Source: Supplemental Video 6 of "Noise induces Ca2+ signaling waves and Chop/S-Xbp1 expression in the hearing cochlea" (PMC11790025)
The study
The authors expose hearing mice to loud noise, then image calcium live in explanted cochleae and measure stress-response (unfolded protein response) genes, to study noise-induced hearing loss.

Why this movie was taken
It looks at hair cells after loud noise. The explant is from an 8-week-old Myo15Cre-GCaMP6f mouse, taken immediately after 8-16 kHz noise at 106 dB SPL, a level that causes permanent hearing loss. The calcium sensor GCaMP6f (green, brighter when cytosolic calcium rises) is expressed in hair cells, with some off-target expression in supporting cells. Single-panel line-scanning confocal recording of the apical turn, one image every 2 s; the printed clock runs from 0 to 200 s. 1 µM ATP is added to the bath at 106 s (labelled). IS, inner sulcus; IHC, inner hair cells; OHC, outer hair cells. A red circle marks one outer hair cell singled out by the authors. Scale bar 20 µm.

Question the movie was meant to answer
What do calcium signal and cell shape do in hair cells of a noise-exposed adult cochlea, before and after ATP is added?

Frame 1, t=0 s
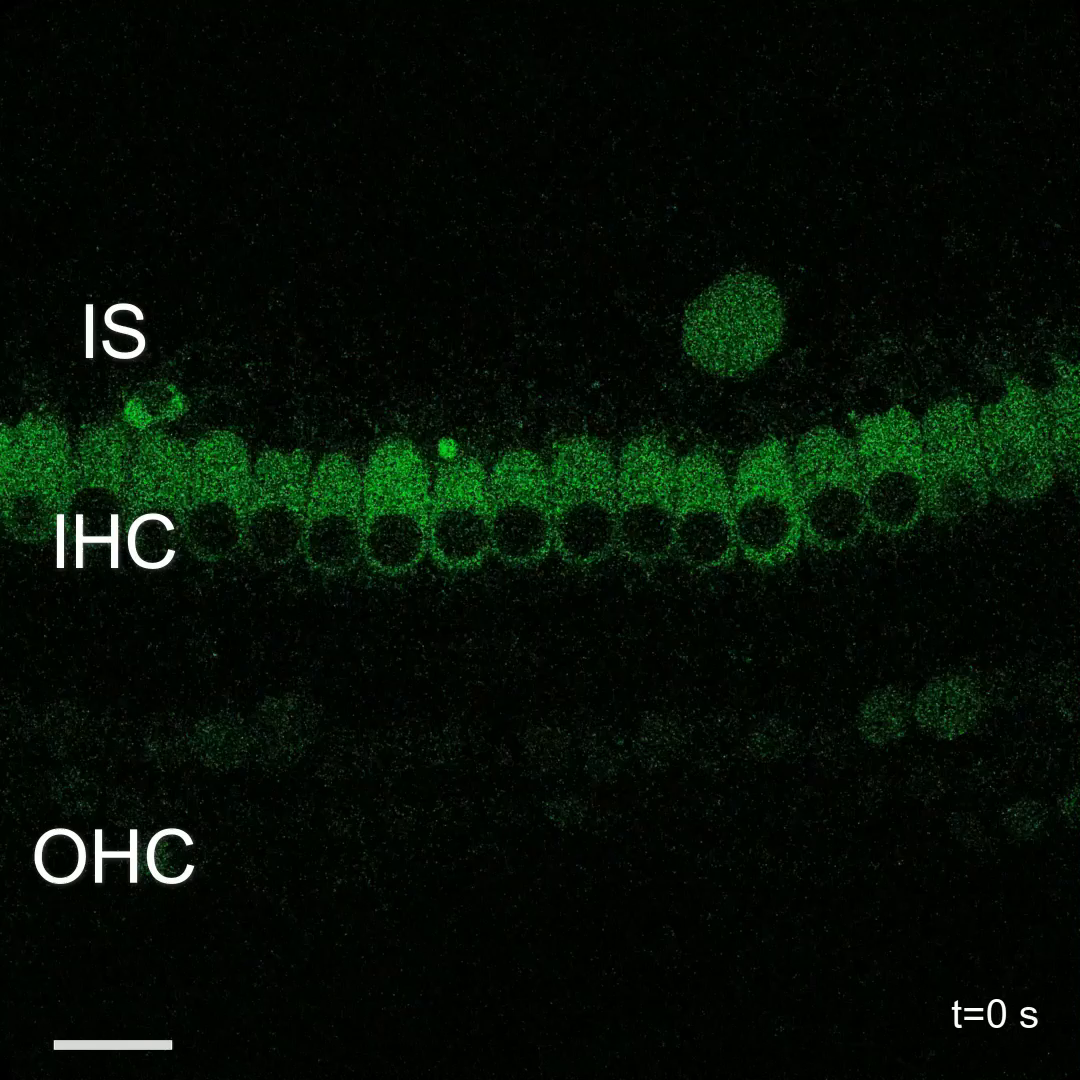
The inner hair cells still stand as an unbroken single row minutes after damaging noise, each with GCaMP6f filling its cytoplasm and a round, dark nucleus, because the sensor is largely kept out of nuclei. Nothing here shows gross rupture, although intact outlines do not rule out sublethal injury. These cells convert sound into calcium-triggered glutamate release onto auditory nerve fibres. The outer hair cells, across the tunnel of Corti, amplify vibration by changing length through prestin, and in other work they are the more vulnerable to noise. Here only scattered outer hair cells rise above background; low resting calcium, weak sensor expression, cell loss or a focal plane missing their bodies could each explain that, so brightness cannot be compared between the two types.

A large, rounded, labelled cell in the inner sulcus is probably an off-target supporting cell, perhaps swollen. The small bright bodies beside the inner hair cells may be blebs or fragments of stressed cells.

The recording first tests whether calcium is stable without stimulation. Then ATP, a signal cochlear cells release when stressed, can admit calcium through P2X channels or release it from the ER through P2Y receptors. One frame gives only a baseline, with no dynamics yet.

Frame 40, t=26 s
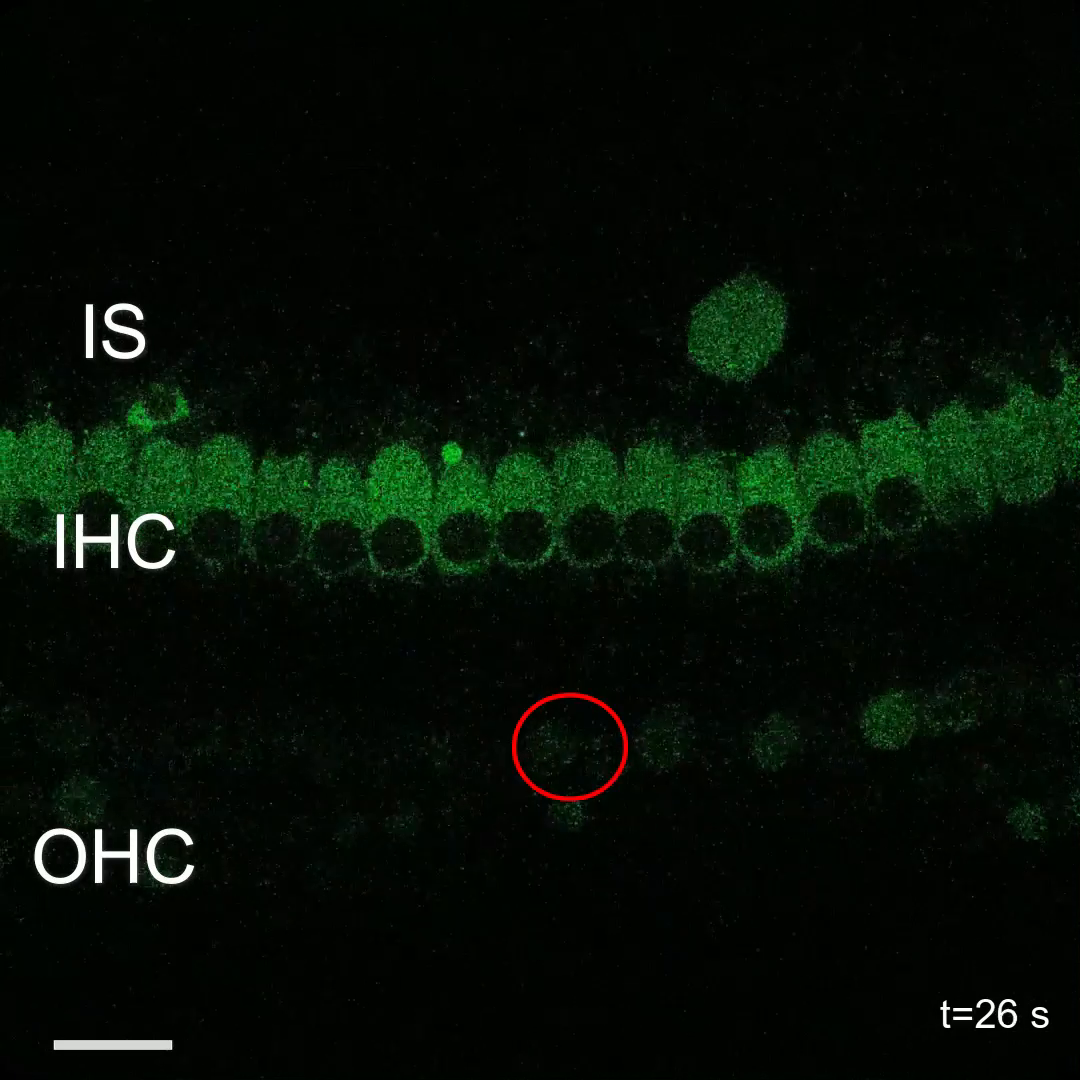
The inner hair cells hold a steady calcium baseline through these unstimulated 26 s. Their cytoplasmic GCaMP6f signal shows no transient or spreading wave, the differences between neighbouring cells persist, and their outlines and dark nuclei keep their shape. In other work, inner hair cells fire spontaneous calcium spikes before hearing begins (PMC9929643), so quiet is expected at this age. It also argues against rapid calcium overload here, though spikes much shorter than the 2 s sampling could be missed.

The outer hair cells behave less uniformly. Of the two bright, touching cells, each about 11 µm wide, one dims by roughly a quarter while the other brightens about 1.5-fold by 24 s. A focal shift shared by both would more easily move them together, so a slow calcium rise in one cell and a fall in the other is plausible. Some drift is present, because the small body beside the inner hair cells fades and returns and a faint outer hair cell group sinks into background. The two cells may also lie at different depths. The outer hair cell the authors now circle is emerging but still dim, with no clear shape change.

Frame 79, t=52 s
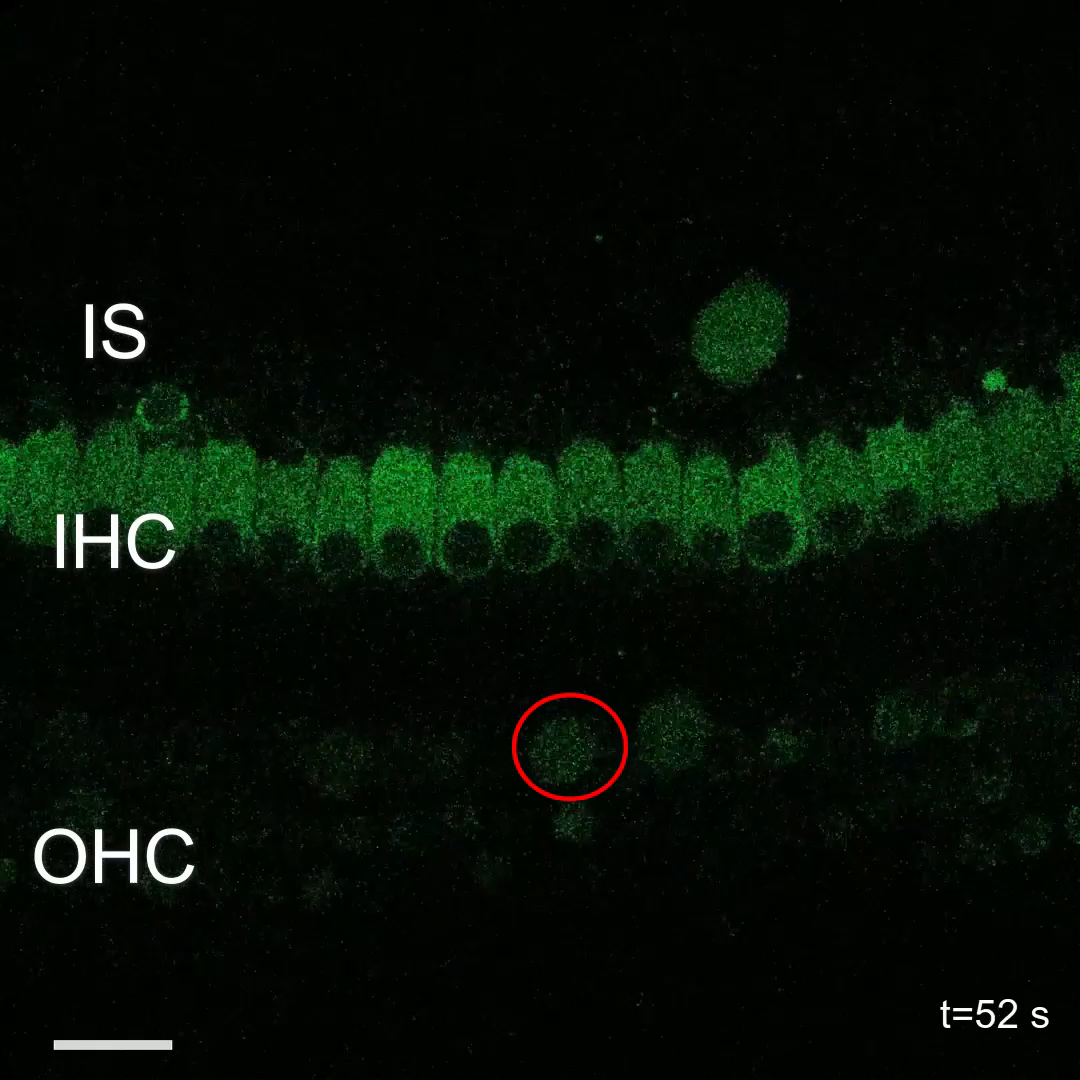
The inner hair cells still hold a steady calcium baseline before ATP, while single outer hair cells brighten and fade one after another. The circled outer hair cell roughly doubles its GCaMP6f signal between 26 and 44 s, to about three times its first level, then holds it. The next bright cell along the row climbs more slowly, another peaks near 40 s and fades, and the brightest cell of the first 30 s loses almost half its signal. This order, away from the first bright pair, could be a slow calcium rise passing between damaged cells, or separate slow transients.

A tilted focal plane drifting along the row could mimic that order. Inner hair cell nuclei shrink or blur together, mostly after about 40 s, and one bleb-like body fades as another appears farther along. Much of the circled cell's rise comes before or early in that drift, so I regard a slow calcium rise as likely but not proven.

The circled cell and its bright neighbour are now about 11–12 µm wide, against 6–7 µm for several nearby outer hair cells. Osmotic swelling from noise-damaged ion balance could explain this, but an oblique section could too.

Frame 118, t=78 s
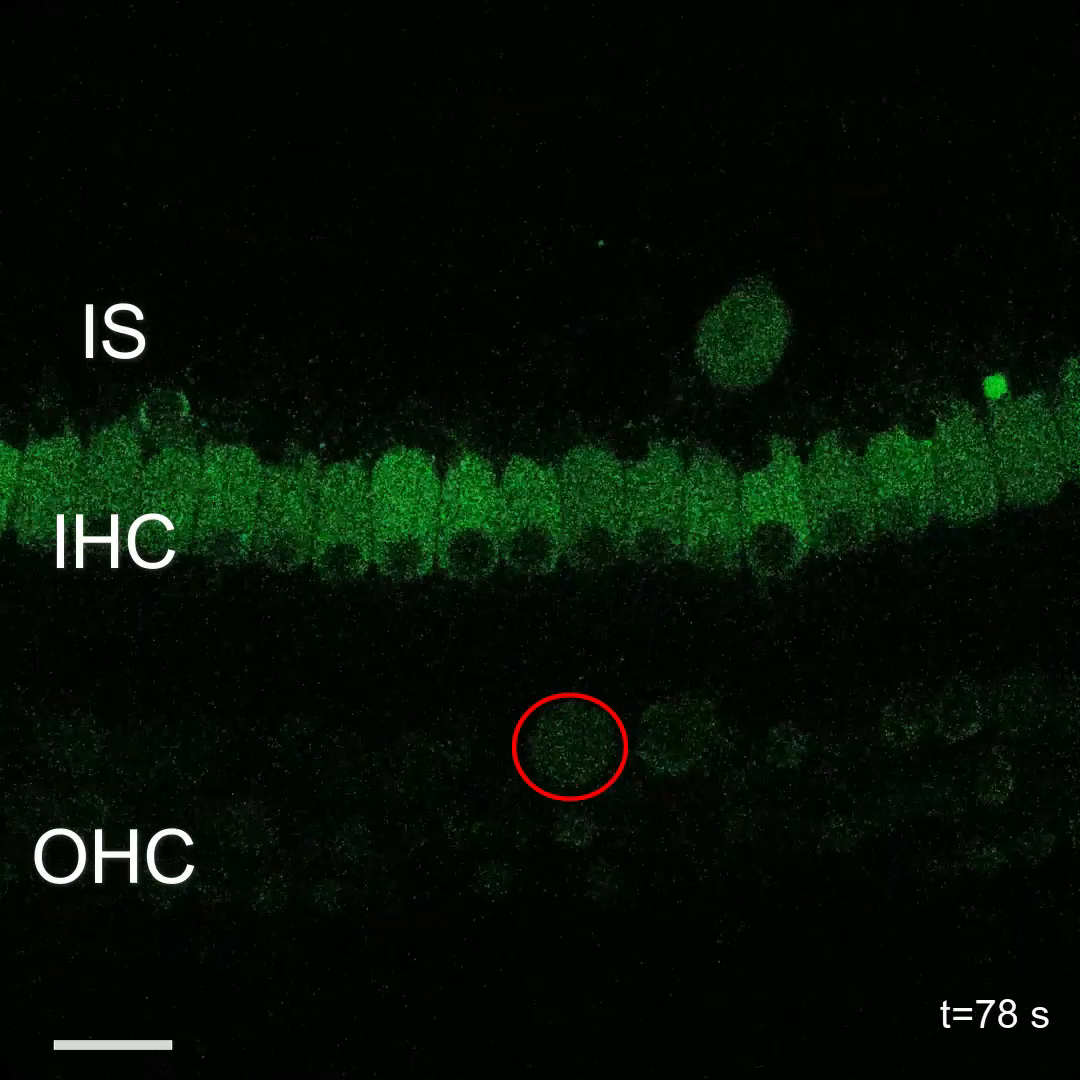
The circled outer hair cell keeps its raised GCaMP6f signal while its rounded profile widens from about 11 to 14 µm, before any ATP arrives. Its brightness per area stays nearly level to about 72 s and slips only slightly by 78 s, so the light from the whole profile rises by up to 40% before falling back. Water entry alone would dilute the sensor: this widening would almost double the volume of a sphere and halve its brightness. If the cell is swelling, its calcium must therefore be rising or staying high at the same time, as noise-damaged membrane or ion pumps letting in calcium, sodium and water would produce.

The main rival is a focal plane moving into the widest part of an already rounded cell, because many inner hair cell nuclei shrink or fade together until about 64 s. Either way the cell is enlarged, since nearby outer hair cells measure only about 6–7 µm across. Its neighbour reaches about 13 µm, then dims and shows a brighter rim around a darker centre, probably its nucleus.

The inner hair cells keep their calcium baseline and columnar shape, so any swelling is confined to particular outer hair cells.

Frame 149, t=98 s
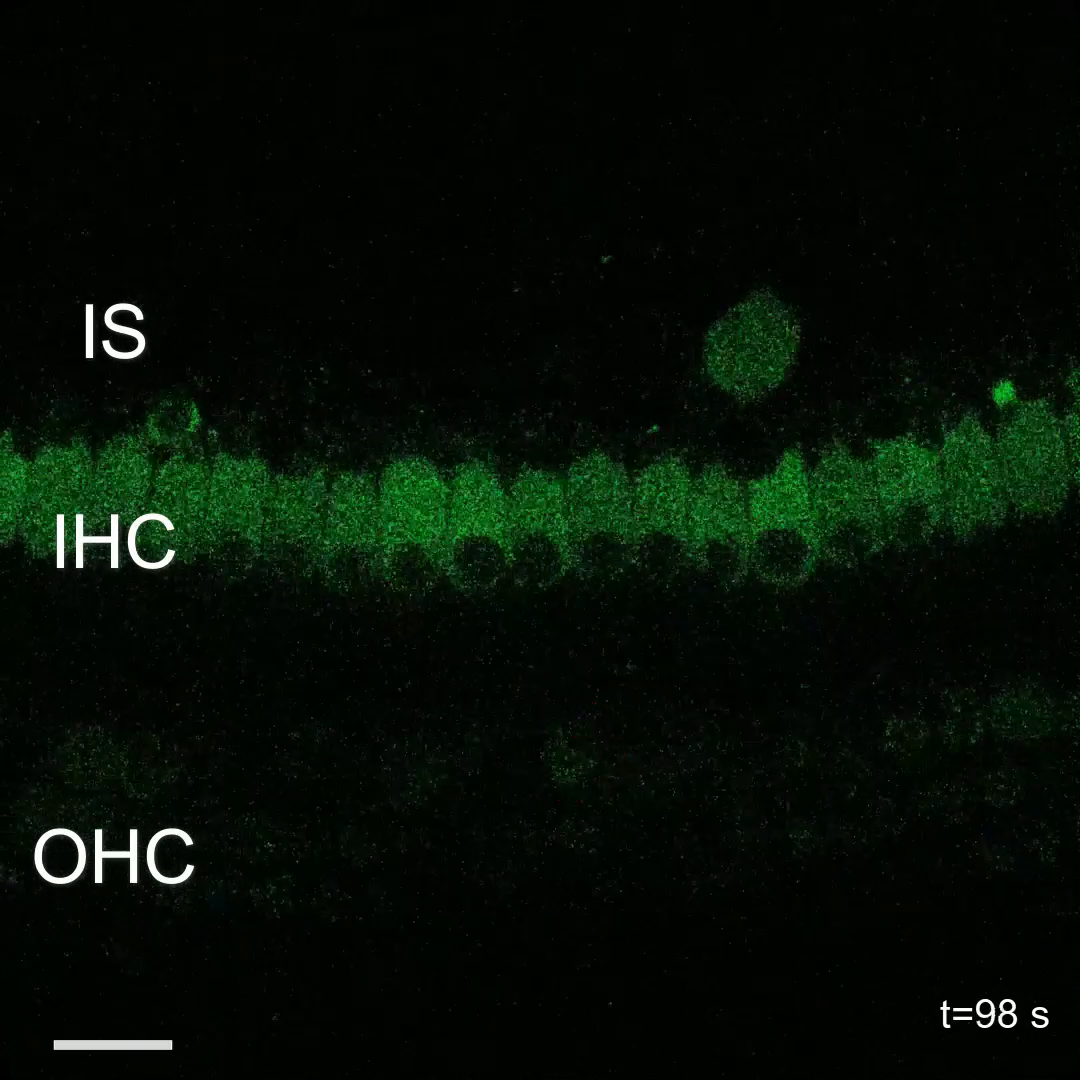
An outer hair cell in another row, about 40 µm from the first and newly circled in yellow, brightens about threefold within a few seconds near 90 s, before any ATP. It loses roughly a third of its GCaMP6f signal by 94–96 s. Nearby cells do not brighten with it and the inner hair cell nuclei barely change, so this looks like a brief calcium transient in one cell rather than focus. It is close to the detection limit and happens only once here.

The first circled cell narrows from about 14 µm at 80 s to 8 µm at 96 s, while its equally rounded neighbour fades out by about 88 s. Its remaining profile keeps most of its brightness. A cell shrinking by losing water would concentrate its sensor and brighten, so the focal plane leaving a rounded cell fits better than volume recovery, although falling calcium could offset concentration. A torn membrane would be expected to let calcium flood in before the sensor leaked away, and no such flash appears in either cell.

The inner hair cells keep their shape and calcium baseline.

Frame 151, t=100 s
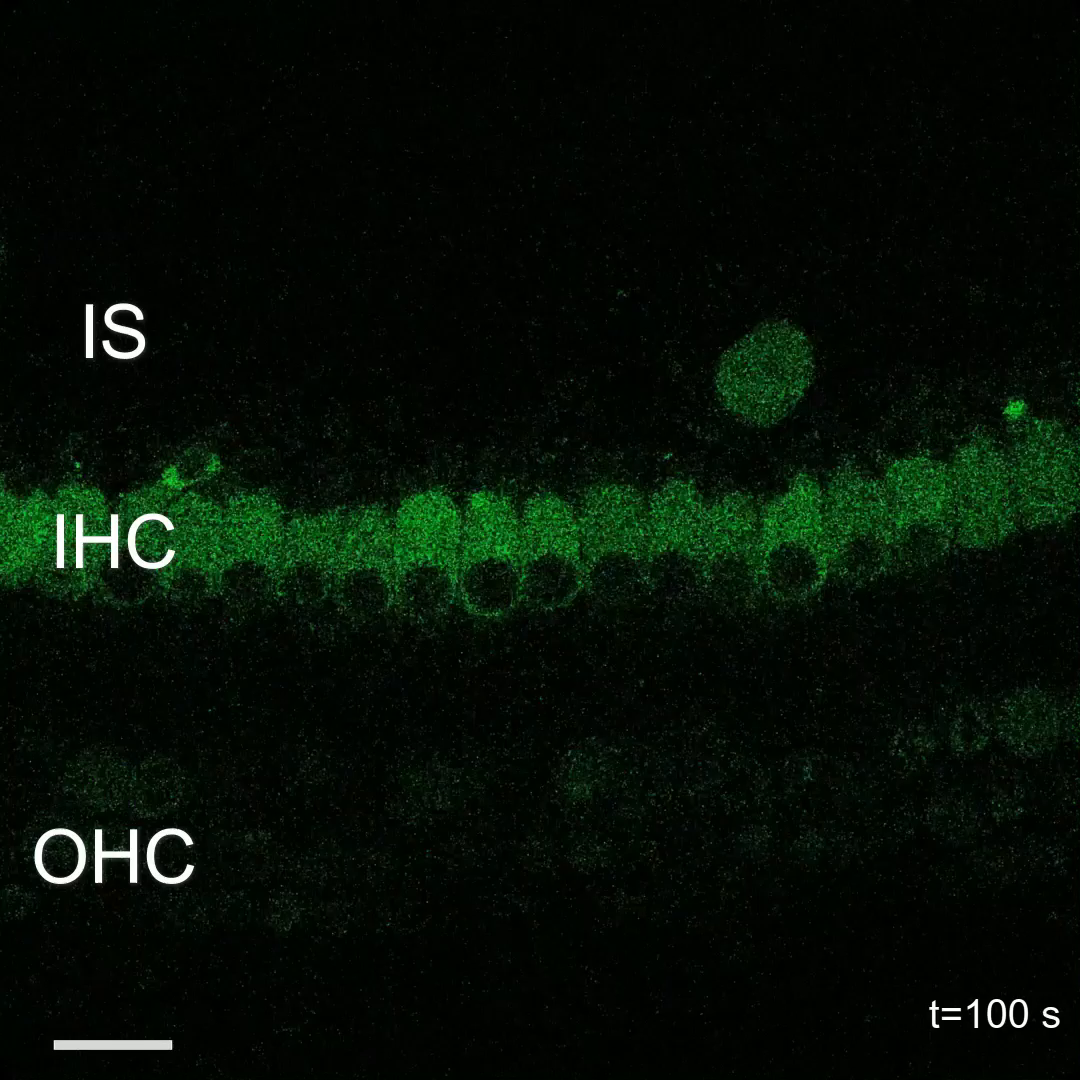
The organ of Corti moves mechanically here, and its hair cells show no clear calcium response. Within one 2 s step the inner hair cells and the rounded inner sulcus cell shift together by about 4–6 µm toward the outer hair cells, while the outer hair cells move only about 2–3 µm. The explant has therefore probably tilted or flexed as well as slid, perhaps disturbed by preparation for the ATP addition, which is labelled only at 106 s.

The inner hair cells now show sharper, rimmed nuclei along much of the row. Some look slightly brighter, but with the section changed this is not good evidence for a calcium rise.

The outer hair cell that narrowed before 98 s, probably the one the authors singled out, is still present as a faint profile about 7–9 µm across, with a fainter shoulder beside it. It has kept its sensor through the movement, so it had not emptied by rupture. No change in its width or calcium stands out over a step in which the plane through it has also changed.

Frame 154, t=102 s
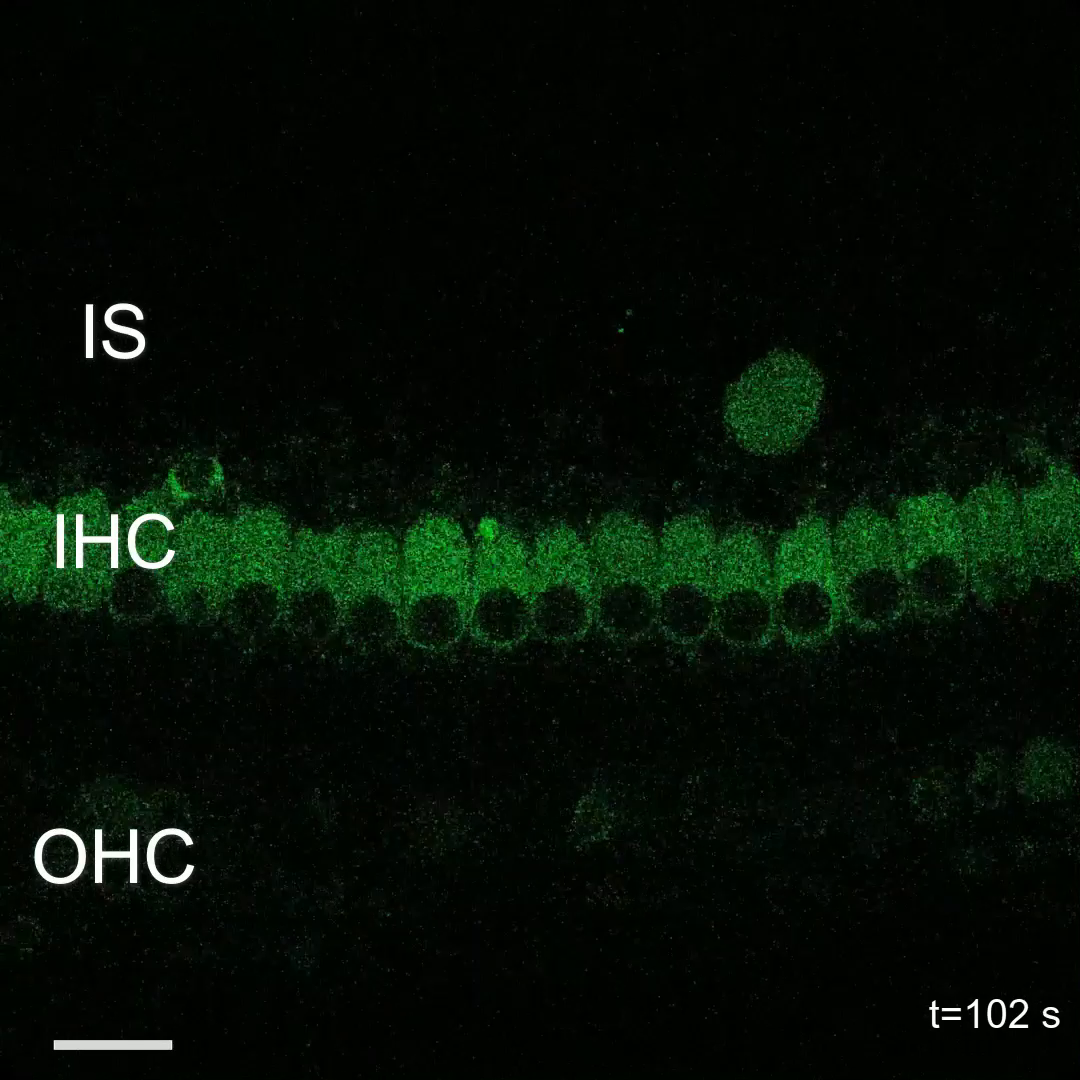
The organ of Corti is still being displaced as a whole, and its hair cells show no calcium response yet, 4 s before the labelled ATP addition. The inner hair cells and the rounded inner sulcus cell move about another 5 µm toward the outer hair cells. This time the outer hair cells move too, by as much as about 8 µm at one end, so the explant is probably rotating or flexing as well as sliding.

Most inner hair cells now show a round, dark nucleus with a thin cytoplasmic rim, because the optical section cuts through their nuclear level. Their cytoplasmic GCaMP6f does not rise, and the mechanical disturbance triggers no obvious wave. The bright, bleb-like body at one cell's edge stands out more clearly, but it was already faintly present.

The outer hair cell I have been following stays about 8–9 µm wide and now shows a brighter, uneven edge, as expected if the plane has reached a different level of the same cell. It neither swells nor collapses visibly during the jolt.

